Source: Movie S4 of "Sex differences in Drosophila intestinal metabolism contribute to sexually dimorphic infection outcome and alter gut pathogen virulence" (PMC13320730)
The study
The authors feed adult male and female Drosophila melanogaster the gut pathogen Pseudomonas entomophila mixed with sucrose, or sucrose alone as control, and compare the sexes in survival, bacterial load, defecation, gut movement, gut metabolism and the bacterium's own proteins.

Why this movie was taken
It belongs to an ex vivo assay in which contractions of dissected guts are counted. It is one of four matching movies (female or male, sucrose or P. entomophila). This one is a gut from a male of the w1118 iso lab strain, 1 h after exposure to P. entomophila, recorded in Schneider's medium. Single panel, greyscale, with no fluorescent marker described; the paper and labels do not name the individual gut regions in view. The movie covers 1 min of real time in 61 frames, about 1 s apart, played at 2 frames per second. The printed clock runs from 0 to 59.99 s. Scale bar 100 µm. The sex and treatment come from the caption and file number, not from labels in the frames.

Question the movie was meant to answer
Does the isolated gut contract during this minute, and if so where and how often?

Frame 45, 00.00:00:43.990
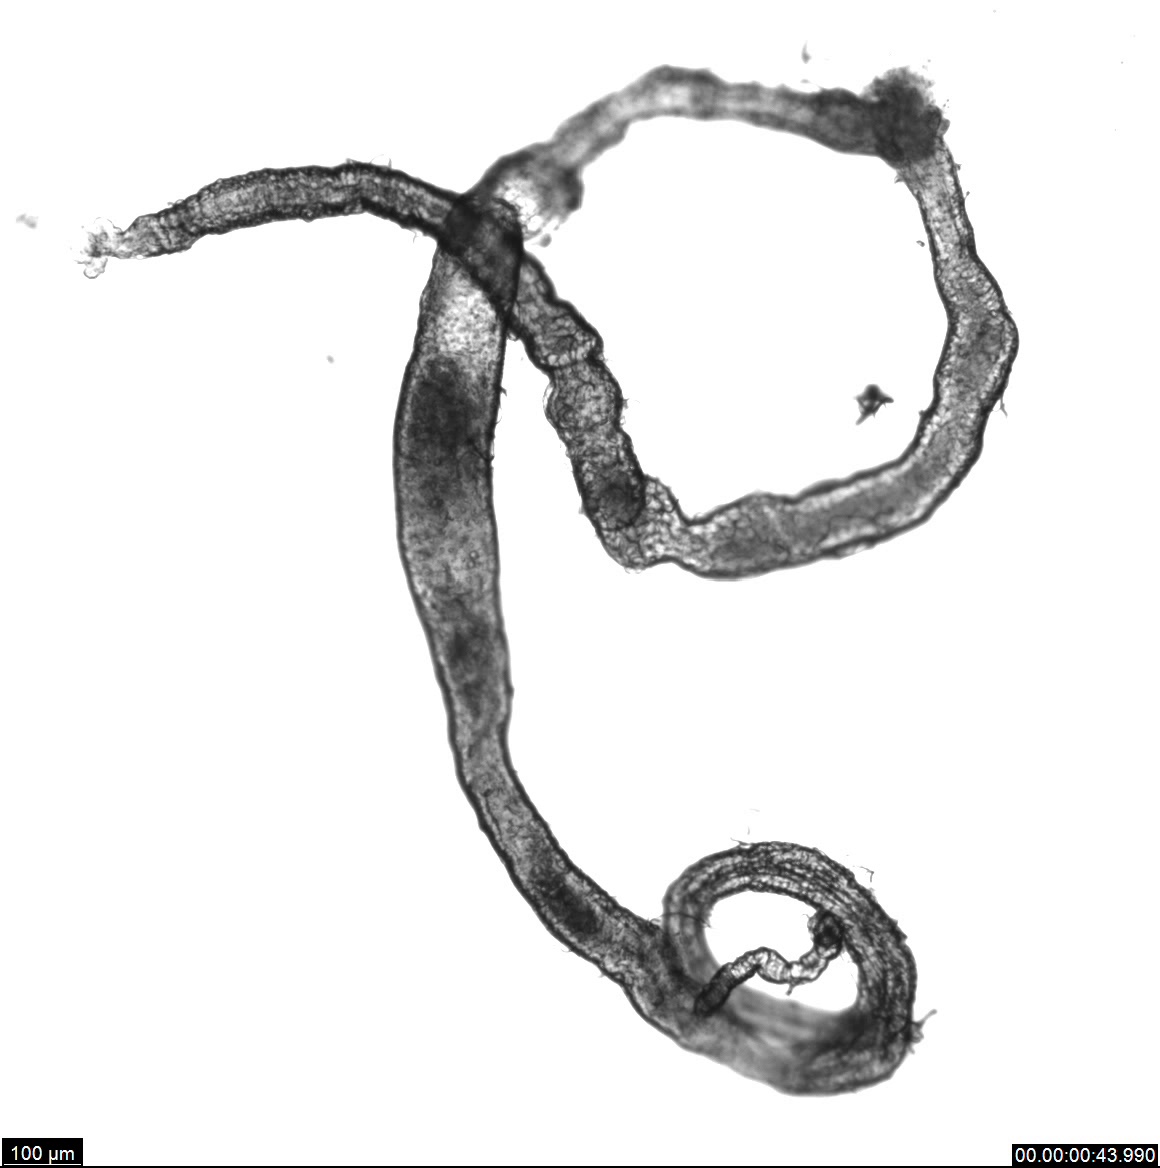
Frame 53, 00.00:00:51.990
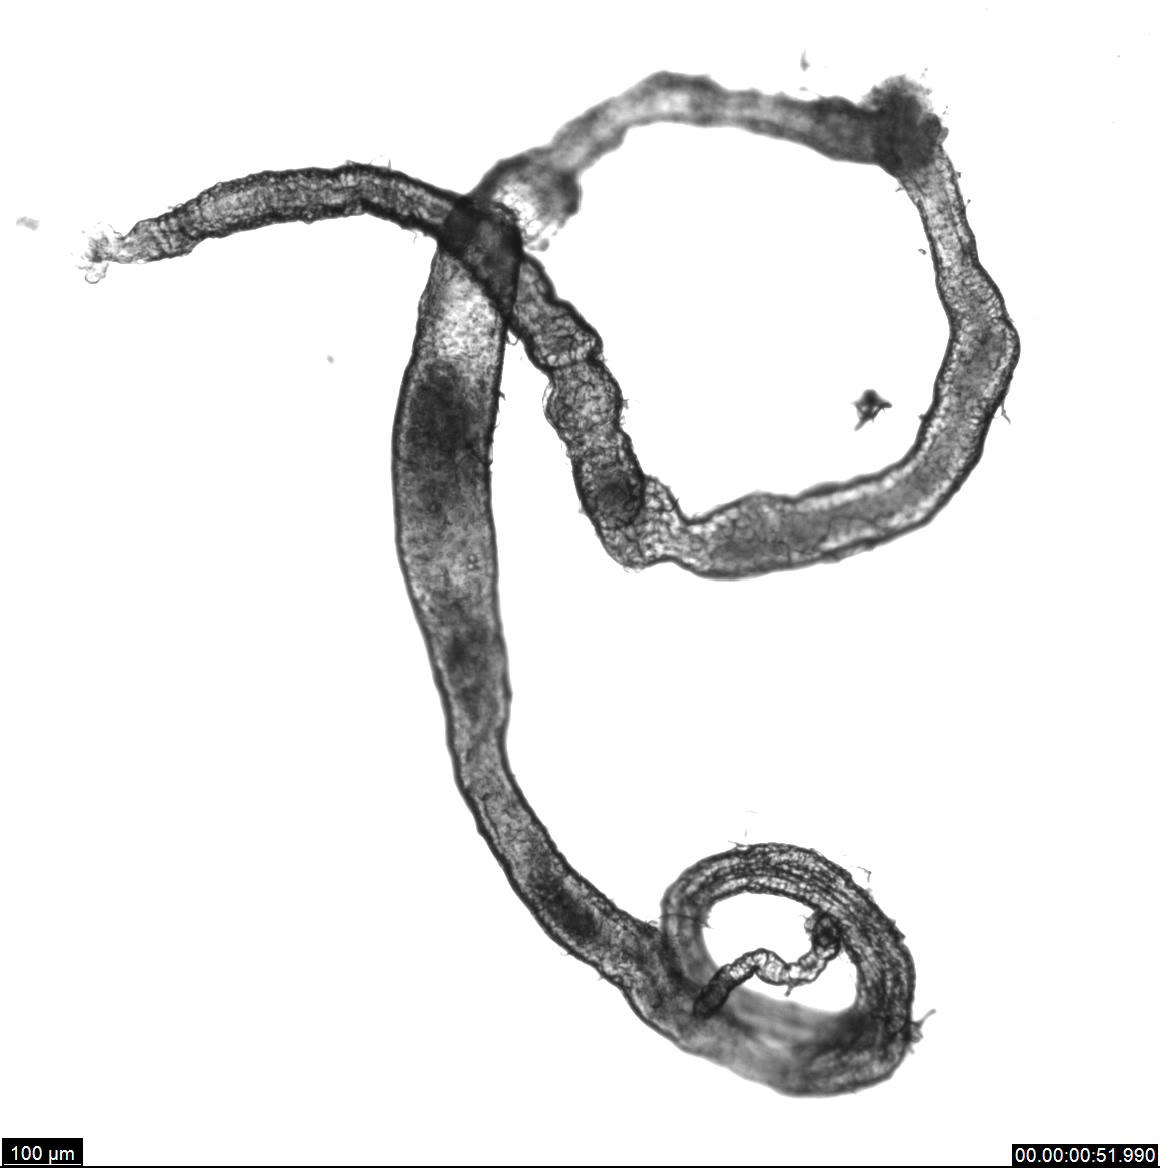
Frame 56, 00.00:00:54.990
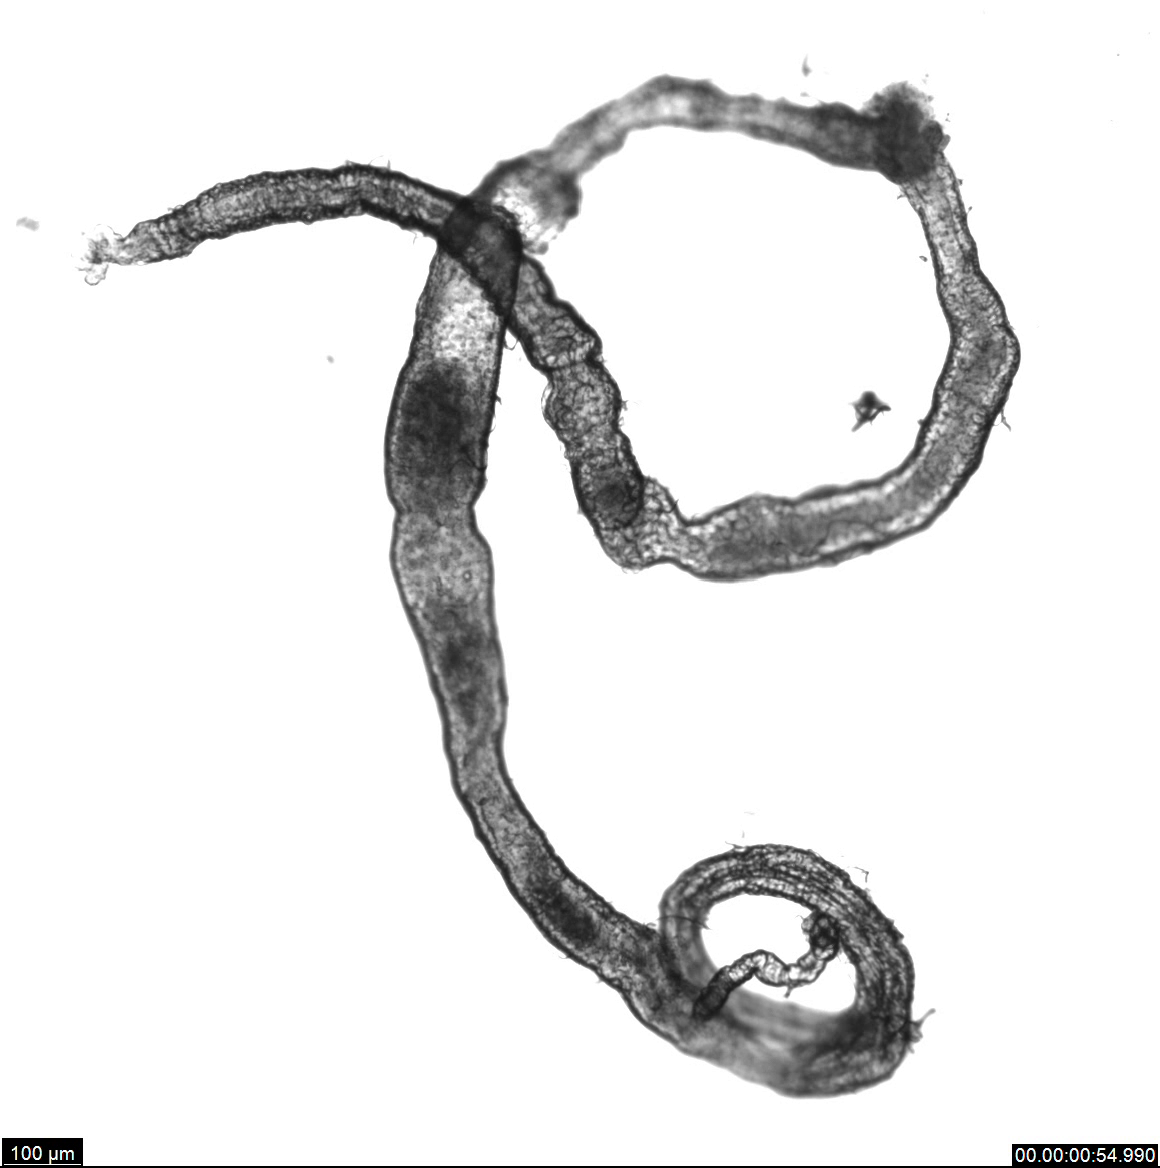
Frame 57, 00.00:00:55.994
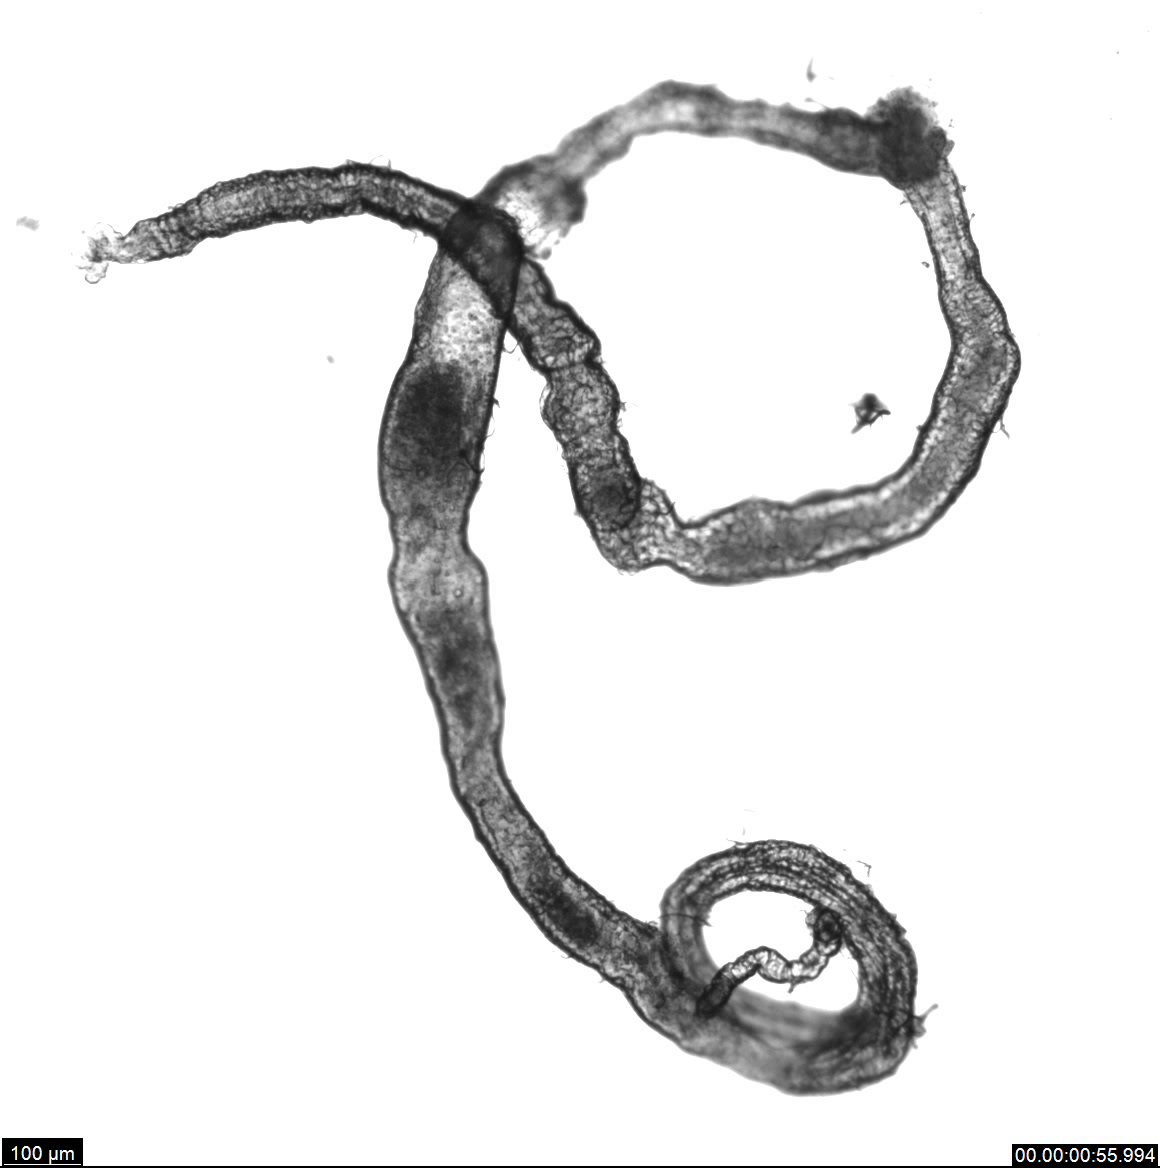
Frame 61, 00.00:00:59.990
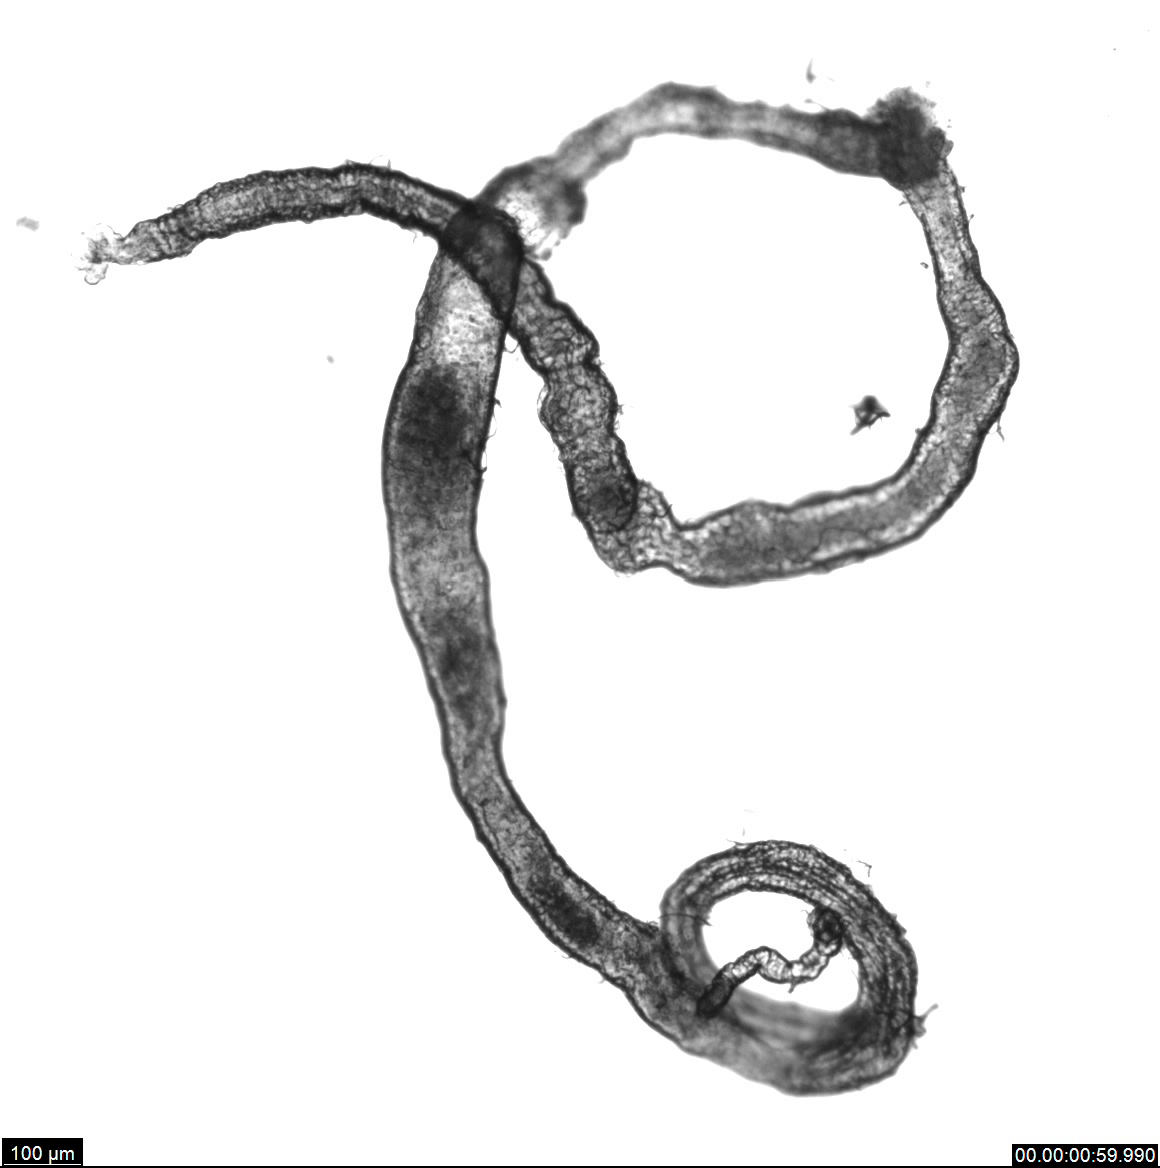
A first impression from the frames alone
The broad segment fires a deep squeeze that travels briefly, stalls and relaxes slowly. Within about 1 s the wall goes from smooth to narrowed by about a fifth. By the next second the tightest point has moved about 40 µm toward the coil, at about 24% narrowing. No further narrowing appears beyond it, and the tube is still about 13% narrowed at 60 s. The loop squeezes are shallower and mostly reopen in 3 to 5 s. This suggests that the regions differ in muscle strength, load from the contents, or coupling between fibres. Abortive peristalsis of this kind is not described in the background.

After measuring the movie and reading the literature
A gut squeeze spreads briefly, stops, relaxes slowly
In one isolated fly gut, a sudden squeeze spread only a few hundredths of a millimetre, stopped and reopened slowly; three squeezes at one spot in a second gut looked much the same, but why they stop is untested.

What cannot be settled comes first. Nothing here tests why the squeeze stops: there is no calcium or muscle signal, frames are 1 s apart, and neither sucrose gut serves as a clean control.

What is seen is firm. The broad descending part of this isolated male gut is still for about 54 s and then squeezes once. Against 1% noise it narrows by about 19% at frame 56 and 25% at frame 57, easing to 12-13% at frame 61. The tightest point moves about 39 µm in one second and then stays put. The squeezed zone widens more than it moves: its front advances about 31 µm, its rear about 8 µm, and the front then holds its place.

Does the ring stay on the same tissue? In part this can be tested. Wall marks move 3-9 px along the axis against 30 px for the ring, although matches near the ring are poor, and one mark is passed by the ring. So the contraction probably spreads over fresh wall. The tube widens by 7-8% beyond it. Widths suggest that contents are pushed both ways, but contents were not tracked, the tube also bends, and brightness rises most beyond the squeeze, so it does not support that reading cleanly.

In S2, an exposed female gut, three of three squeezes at one site shift by about 30, 43 and 17 µm and stop; the third spreads both ways, and no wall marks were tracked there. Together that is four of four squeezes on broad segments in two guts. Against a general rule, nine loop squeezes in this same gut show no clear spread, and their decay times scatter too widely to show that the broad part relaxes more slowly.

The best reading is a local contraction of limited spread. 'Abortive peristalsis' would need a full wave for comparison, and none was seen. The reader's regional differences in strength, load or coupling remain untested.

The paper counts any visible contraction by hand and plots rates (Figs. 3D and 5I; Methods). It does not describe spread or arrest. The nearest work I opened reports local longitudinal spasms after bacteria in adult guts, in contrast to travelling circular peristalsis. What is left as new is small: the measured short spread and stop of a narrowing squeeze, in four events.

The original 200-ms recordings could measure how far each squeeze spreads in exposed and control guts. Calcium imaging would tell whether excitation stops or only force fades.

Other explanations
1. A true peristaltic wave blocked by load, injury or infection: fits the stationary front and distal bulge; needs a full wave or a clean control, neither available. About 12%.
2. Excitation travels on silently while force fades: needs calcium imaging, cannot be excluded; passive inflation explains the distal widening equally well. About 13%.
3. The ring stays on the same tissue and longitudinal shortening carries it: marks move 3-9 px against 30 px in S4, but the matches nearest the ring are poor, and S2 was not tested. About 5%.
4. Focus, drift or bending: narrowing is about 25 times the noise and the volume index changes by about 0.5% from frame 54 to frame 57. Bending is real and makes the squeeze look one-sided. Brightness is no clean support: it rises 109 to 119 in the squeezed zone but more, 132 to 154, just beyond it where the tube widens. About 5%.
5. Regional difference in strength, load or coupling: depth differs (25% against up to 17%), but decay times overlap and load and coupling were not measured. Untested; compatible with the explanation above.

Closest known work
Nearest: PMC6138423 (passages opened). Adult fly gut after ingesting bacteria shows local spasms of longitudinal fibres, not all at once, distinguished from peristalsis as a propagating circular wave; circular thickening was never seen. Same: local, brief events after bacteria. Differs: here the tube narrows, the spread and arrest are measured, and the bacterium is another one.
PMC2933646 (passages opened): repeated peristaltic contractions in the junction region of larval midgut, 6 in 50 s. Differs: larva; no front arrest in the passages read.
PMC13671641 (passages opened): same assay with P. entomophila and a toxin mutant, contraction counts.
PMC8533061 and PMC5735100, passages opened: adult gut contraction counts.
PMC11584180 (passages opened): contraction waves in larval guts in Schneider's medium.
PMC6568239 (abstract opening only): fish gut, propagating contractions distinguished from other types.
Left as new: only the measured short spread and stop of a narrowing squeeze in adult fly gut, four events in two guts.

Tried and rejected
Width maps along hand-drawn midlines in all four movies: useful in S4 and S2, confounded in S3 by whole-gut swings and in S1 by drift and opaque contents. Slower relaxation in the broad segment: rejected, since loop decay fits scatter from 2.5 to 19 s or fail as baselines shift, and S2 gives 2.8-6.1 s. Spread in loop squeezes: not resolved in 9 events. Template tracking inside the ring: poor matches. Brightness as proof that contents leave: not clean. Gut region and mouth-to-anus direction: not identified. Corrected from my first version: S2 shifts are 17-43 µm, not 26-30 µm; the brightness argument is withdrawn; and the local squeeze is no longer called ordinary for these guts.

